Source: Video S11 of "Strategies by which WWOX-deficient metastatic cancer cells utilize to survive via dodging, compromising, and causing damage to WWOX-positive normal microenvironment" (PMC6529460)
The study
The authors seed two cell populations in the two chambers of a culture-insert, remove the insert to leave a gap of about 500 µm, and film the populations by time-lapse microscopy. They ask how cells with and without WWOX affect each other's migration, redox activity and survival.

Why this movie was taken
It is the same-genotype control for co-cultures of Wwox knockout and wild-type cells. Both sides are wild-type (Wwox+/+) mouse embryonic fibroblasts. Bright field is merged with red fluorescence; red is Redox Sensor Red CC-1, a dye reporting redox activity. The paper also used propidium iodide uptake into nuclei to score cell death; whether it contributes to the red here is not stated. The legend does not say whether both sides were stained equally. Single field, one population at the left and one at the right, with the gap between. Frame interval (10 min in several other movies of the paper) and scale are not stated for this one.

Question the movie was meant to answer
When wild-type cells face wild-type cells across a gap, how do their migration, red redox signal and survival behave over time, on each side?

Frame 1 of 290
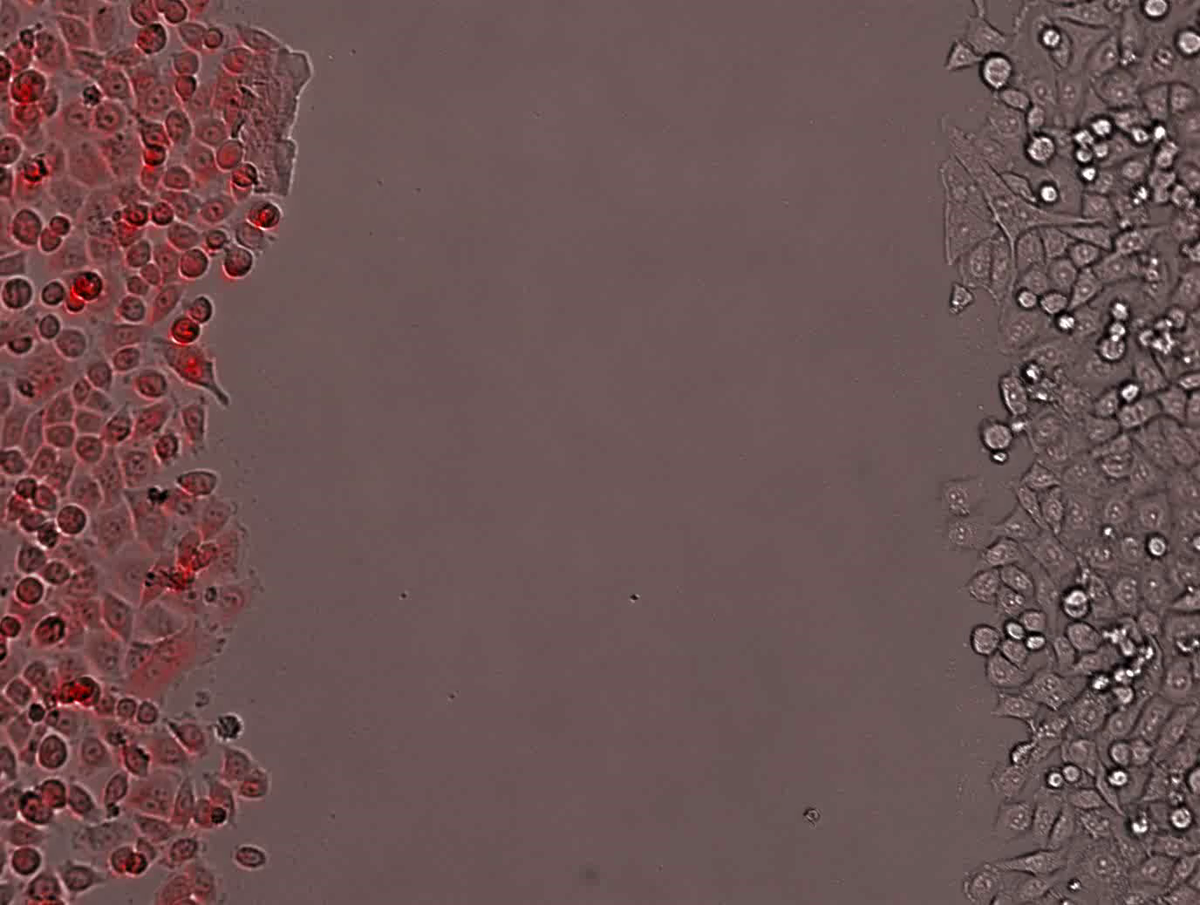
Two sheets of wild-type mouse embryonic fibroblasts face each other across bare substrate that the insert kept cell-free. In fibroblasts generally, losing neighbours on one side lets actin polymerise into lamellipodia at the free edge, and adhesion and rear contraction then pull the cell outward until it meets another cell. Since both sides carry WWOX, the movie sets the baseline for movement, redox activity and survival without a genotype difference.

Migration has barely begun. Both margins are ragged and the gap is almost empty, but a few edge cells have already spread thin, broad lamellae into it, and one left-hand cell extends a tapered process. Behind the margins, flattened cells with visible nuclei and nucleoli are packed together with many rounded cells, which could be poorly spread, mitotic or dying; the clusters of small refractile bodies on the right are probably debris or dying cells.

Redox Sensor Red CC-1, which fluoresces once oxidised, marks the left population diffusely and some of its rounded cells strongly, while the right shows almost none. With matched genotypes, this most likely means only the left was loaded with dye, so it cannot be read as a redox difference. The brightest rounded cells may be oxidatively stressed, thicker, or taking up propidium iodide, if that was present.

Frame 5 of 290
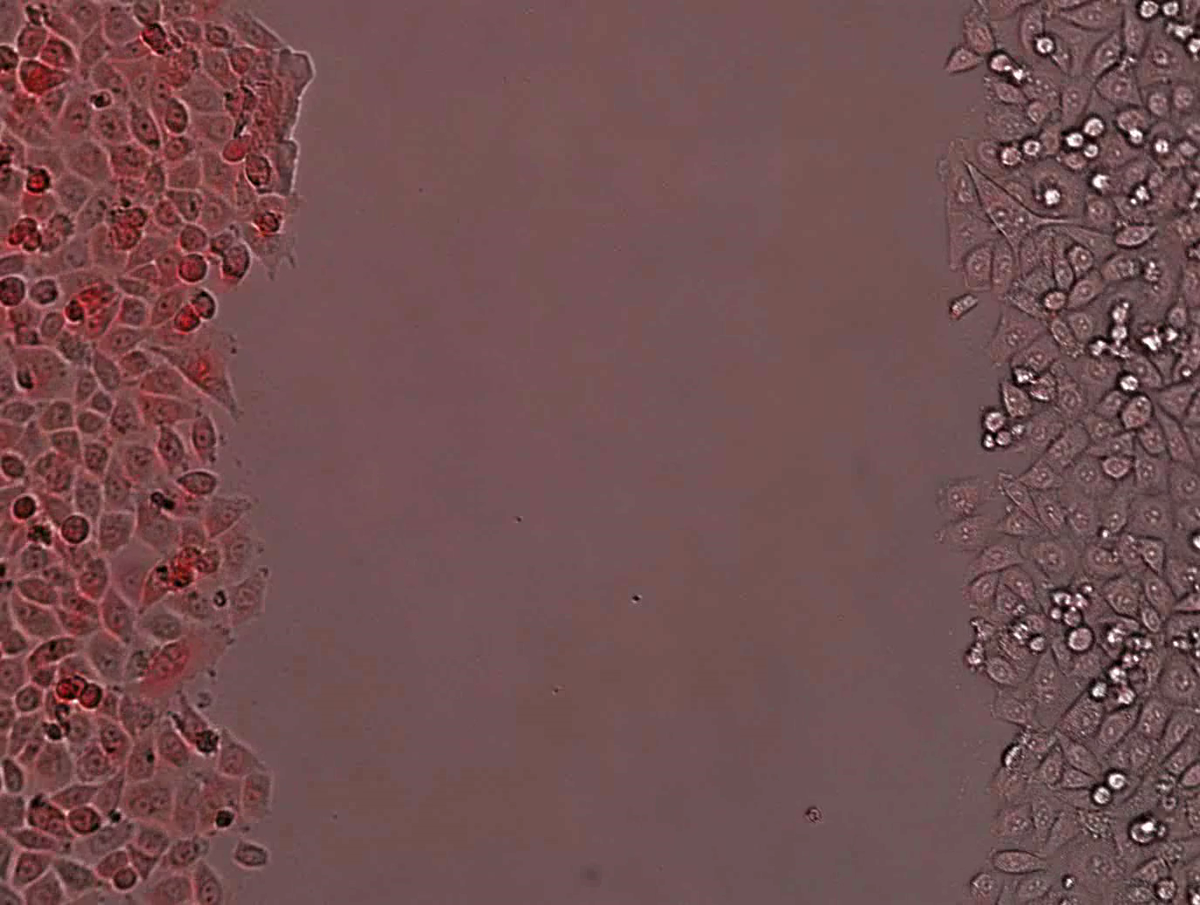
The left fibroblasts are mostly still settling onto the substrate rather than migrating. Many cells that were rounded have flattened into polygons that meet their neighbours, so most were probably incompletely spread after seeding, not dying. Integrin adhesions and actin-driven spreading would do this. At the free edge, the tapered cell has broadened into a triangular lamella, and a cell near the upper corner has pushed out a thin, spiky one, yet both margins have scarcely advanced.

On the right, several large rounded cells at or near the edge have broken up into clusters of small refractile bodies, more like apoptotic blebbing than division, though no death marker confirms it. Some cells are therefore probably lost even with WWOX on both sides.

Redox Sensor Red CC-1 is probably leaving the left cells. Their signal above the gap falls by about a quarter, and one very bright cell loosens into a granular patch, while from about frame 3 a red haze spreads through the bare gap, strongest beside the left sheet and weakest toward the right. A small dye could cross the gap by diffusion within minutes to tens of minutes, and a mitochondrial dye is known to pass between cells through the medium (PMC13030966). The right cells do not yet exceed the haze, so they show no redox activity of their own.

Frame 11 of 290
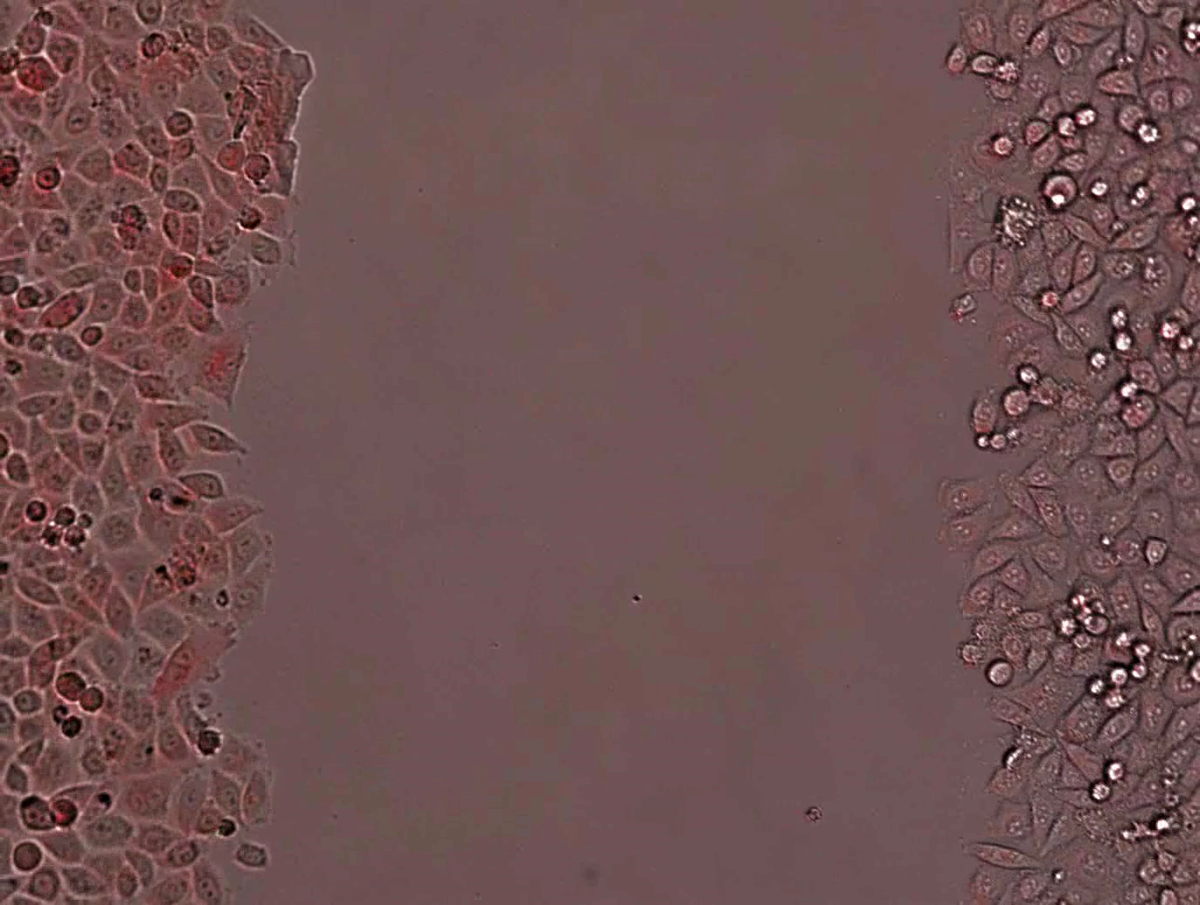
The left fibroblasts keep settling and remodelling their free edge, with almost no net advance. The triangular edge cell has spread into a broader fan with granular Redox Sensor Red CC-1 signal near its centre, and a neighbour has tapered toward the gap. Both changes fit protrusion starting before traction can move the sheet.

Some cells are probably dying on both sides. On the right, a long, well-spread cell near the edge retracts and, late and abruptly, becomes a blebbing, granular mass. On the left, a large rounded cell is replaced by a cluster of small round bodies. Both look like apoptotic fragmentation, unconfirmed.

The right sheet is now taking on dye. Its flat and rounded cells alike rise above the gap's haze from about frame 6, when that haze peaks and begins to clear, while the left signal above the gap falls by about 40%. A gain that arrives across the whole right sheet just after the haze reaches it is best explained by right cells taking up Redox Sensor Red CC-1 released from the left. Bleaching may add to the left's loss, and a real redox change cannot be separated from this redistribution.

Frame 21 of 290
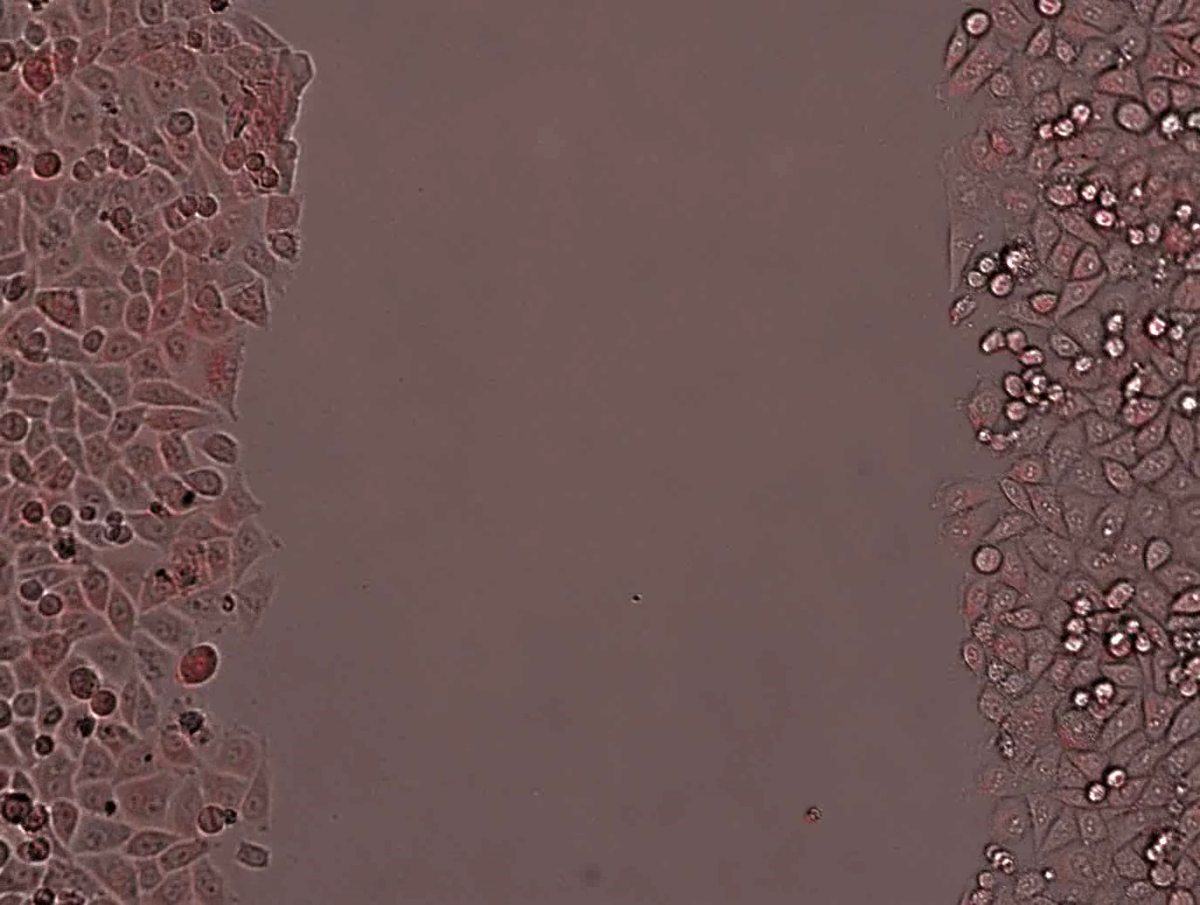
The left fibroblasts are cycling as well as settling: at least two probably divide behind the margin. One rounds up beside the earlier cluster of small bodies, stays smooth and spherical for several frames, then gives way to two smaller round cells; another nearby does the same later. Mitotic rounding, driven by cortical actomyosin and adhesion release, explains this better than blebbing death, so my earlier reading of rounded left cells leaned too far toward apoptosis.

The granular fan-shaped edge cell keeps its lamella. A different dye-rich cell, lower on the margin, holds an elongated shape until frame 19, then detaches and rounds within two frames, exposing bare substrate. It is probably entering mitosis, though death is possible. Its brighter Redox Sensor Red CC-1 signal likely reflects the same dye packed into a thicker cell.

The sheets barely advance. Right cells keep rounding and clustering, mixing possible divisions with probable deaths. The left signal above the gap falls by another fifth while the remaining haze in the gap clears, and the right sheet keeps the dye it has gained, which fits continued redistribution with some washout or bleaching.

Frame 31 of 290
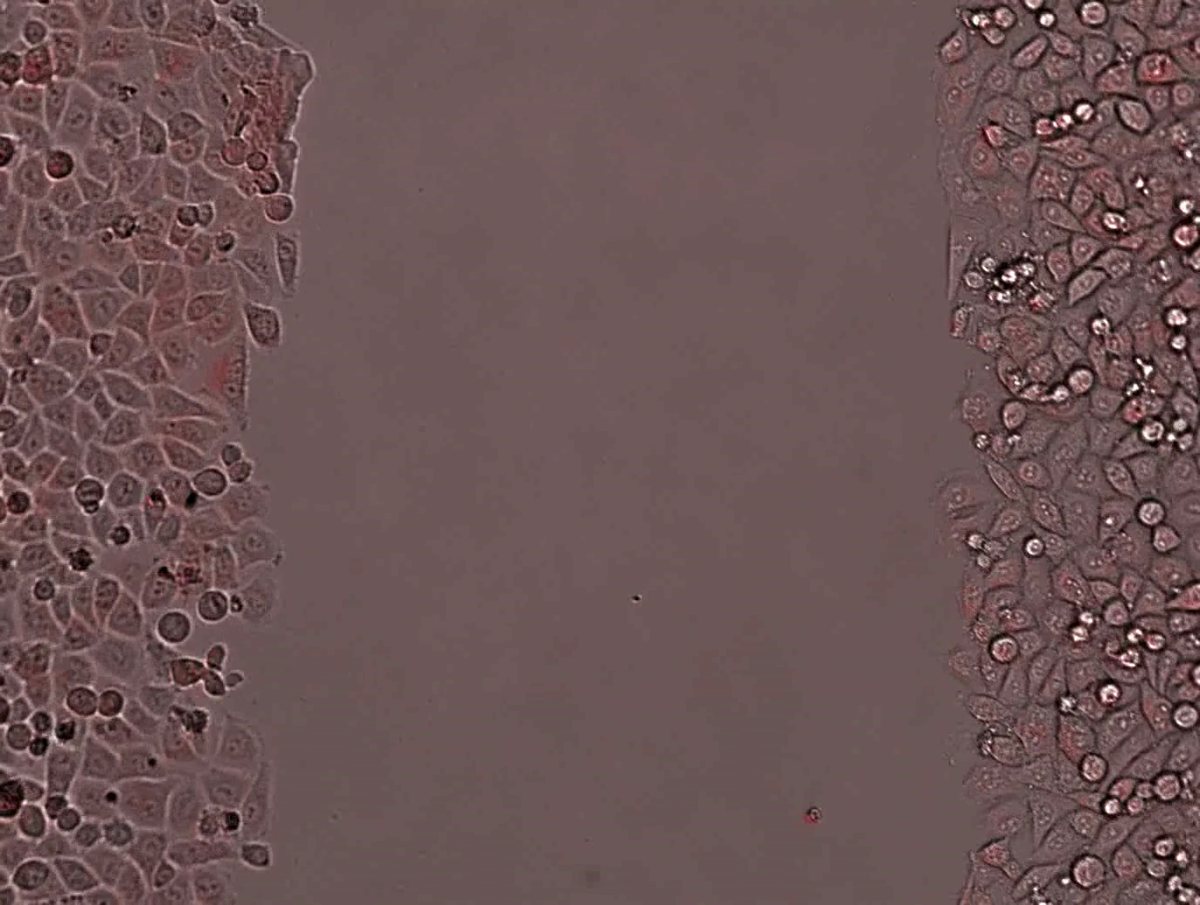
The left fibroblasts are now dividing in good number, which shows that the sheet is healthy enough to proliferate before it migrates. Several cells round up smoothly and then give way to two small daughters within a few frames, including an oval cell at the margin. Two show a dark bar across the middle, probably chromosomes aligned on the metaphase plate; one has since divided. Some daughters already re-flatten as their adhesions re-form.

The large dye-rich edge cell behaves differently. It stays rounded far longer than its neighbours, becomes lobed, then abruptly separates into several unequal bodies. A multipolar division of a polyploid cell could do this after mitotic delay, but apoptotic fragmentation remains possible, so my earlier mitosis reading is only partly supported.

On the right, one edge cluster disintegrates into granular, probably dead remains, while other rounded clusters thin out as cells spread or disperse. Neither front advances meaningfully. Left Redox Sensor Red CC-1 signal falls by another quarter, to about the level of the right sheet, while the bare gap hardly changes. Two sheets that started so unequal and end up equal look like cells sharing dye through the medium, with some bleaching, rather than a redox change.

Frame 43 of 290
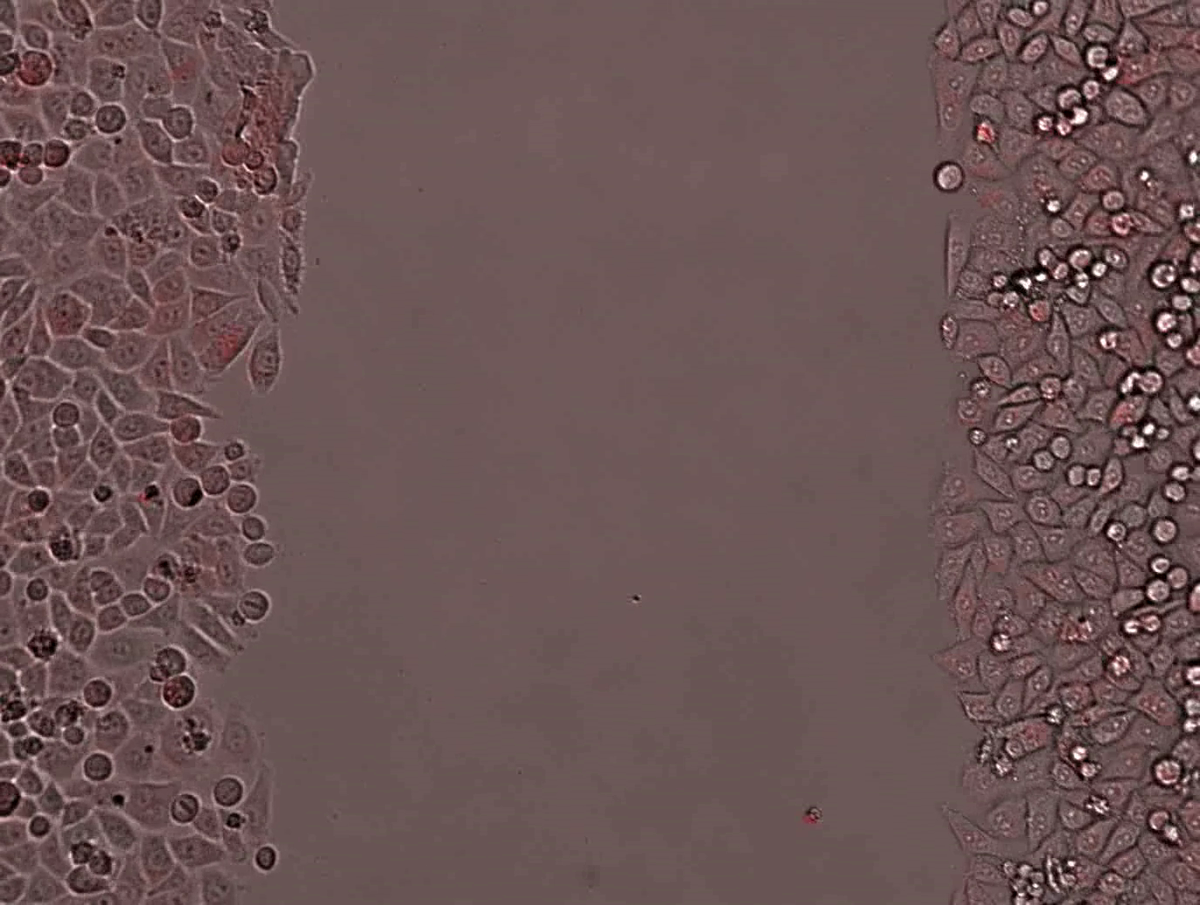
Division and death now run side by side in the left fibroblasts, and both stall the front. Two flat cells at the free edge round up, giving up their lamellae, and show the dark bar of a probable metaphase plate. One splits into two daughters within about six frames of rounding; the other is still undivided, perhaps held by the spindle checkpoint. Nearby daughters re-spread as slender cells.

The unequal bodies from the rounded dye-rich cell bleb into a granular cluster, then fuse stepwise into smooth spheres. Apoptosis followed by secondary necrosis could give such swelling, but lobes of one cell that failed cytokinesis could also fuse again.

Edge cells higher up do move, but mostly along the margin: one crawls past the granular, dye-rich fan cell, which sends out a tail and then retracts it. On the right, cells push pointed protrusions and gain a little ground, while one edge cell rounds smoothly, probably for mitosis, and others bleb. The left sheet's loss of Redox Sensor Red CC-1 levels off, and both sheets now carry about the same signal.

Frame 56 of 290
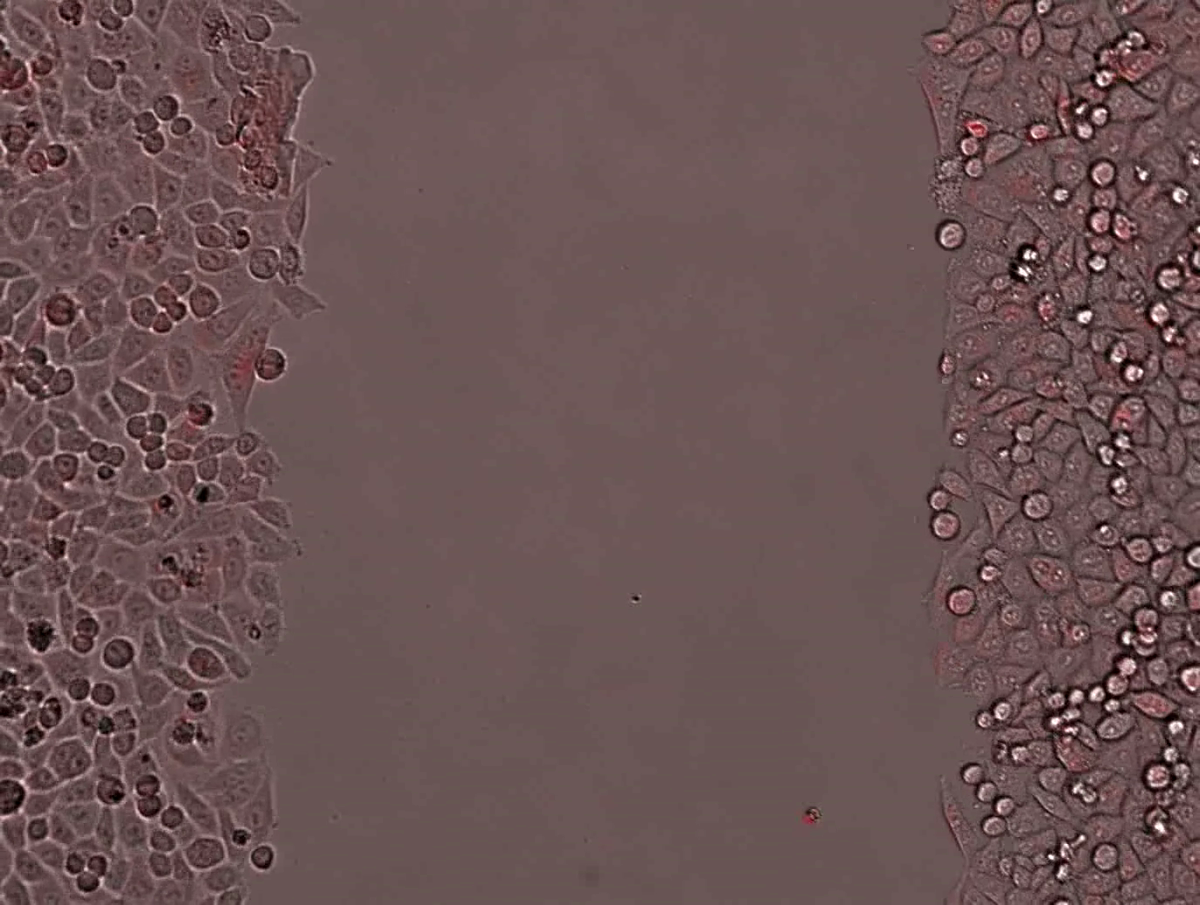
Left fibroblasts are finishing mitosis and rebuilding the leading edge from their daughters. The margin cell I suspected of checkpoint delay divides within four frames, so its spindle was satisfied; another with a plate-like bar behind the lower margin also splits. Within a few frames edge daughters flatten and push pointed protrusions outward, as adhesion and actin-driven spreading resume. Farther up, pointed lamellae also enter the gap, so the left front gains slight ground. The oval neighbour of the dye-rich fan cell rounds and stays undivided for about ten frames.

The largest body of the lobed, dye-rich lower cell stays one sphere behind the margin, with small dark bodies beside it, and finally re-flattens into an oval cell. Its survival favours a multipolar division with failed cytokinesis over secondary necrosis.

On the right, a rounded edge cell splits into two small bodies that become granular, perhaps daughters dying after division. Other edge cells round up, opening local recesses, so turnover offsets advance. Redox Sensor Red CC-1 changes too little to indicate a redox response.

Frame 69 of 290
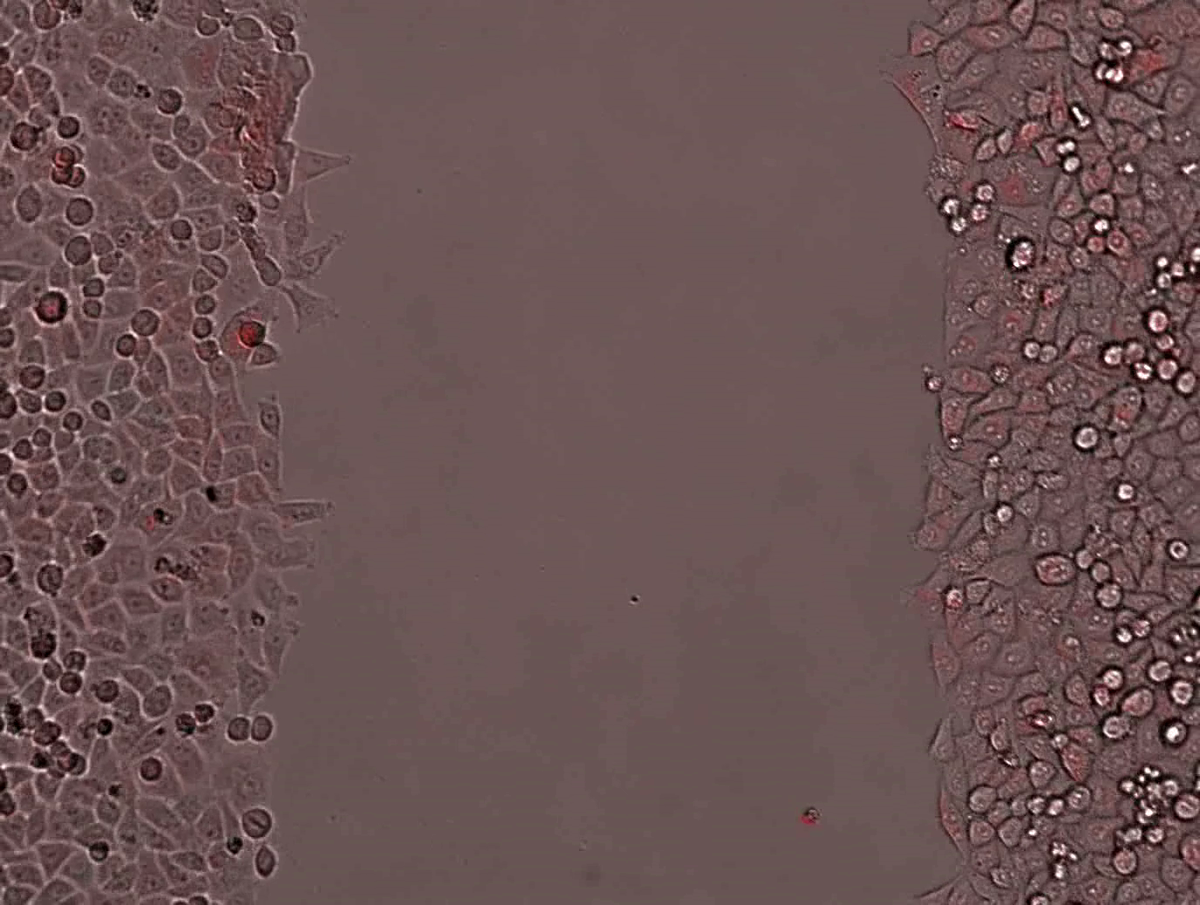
Both fronts now gain a little ground as cells leaving mitosis re-spread and push into the gap. At the mid-left margin, a cell stretches into a narrow spindle pointing straight outward, while neighbours send out broader, spiky lamellae, probably led by actin polymerisation. On the right, rounded edge cells in the middle give way to flattened ones, filling earlier recesses, and an upper edge cell extends a pointed process.

Mitosis still interrupts this. The oval neighbour of the dye-rich fan cell splits into three small bodies after its long round phase, so it was dividing, not dying, and probably on a multipolar spindle. Within about four frames the three become two: one spreads, and the other is a compact sphere lying over the fan cell, which remains spread beneath it. The strong Redox Sensor Red CC-1 signal at that sphere probably comes from the overlap and thickness of two dye-containing cells, though stress is possible. A lower-left edge cell goes from flat to round to two daughters within about four frames.

Deeper on the right, a new cluster of small refractile bodies suggests apoptotic fragmentation, and upper edge cells round and divide. Neither sheet shows a concerted redox response.

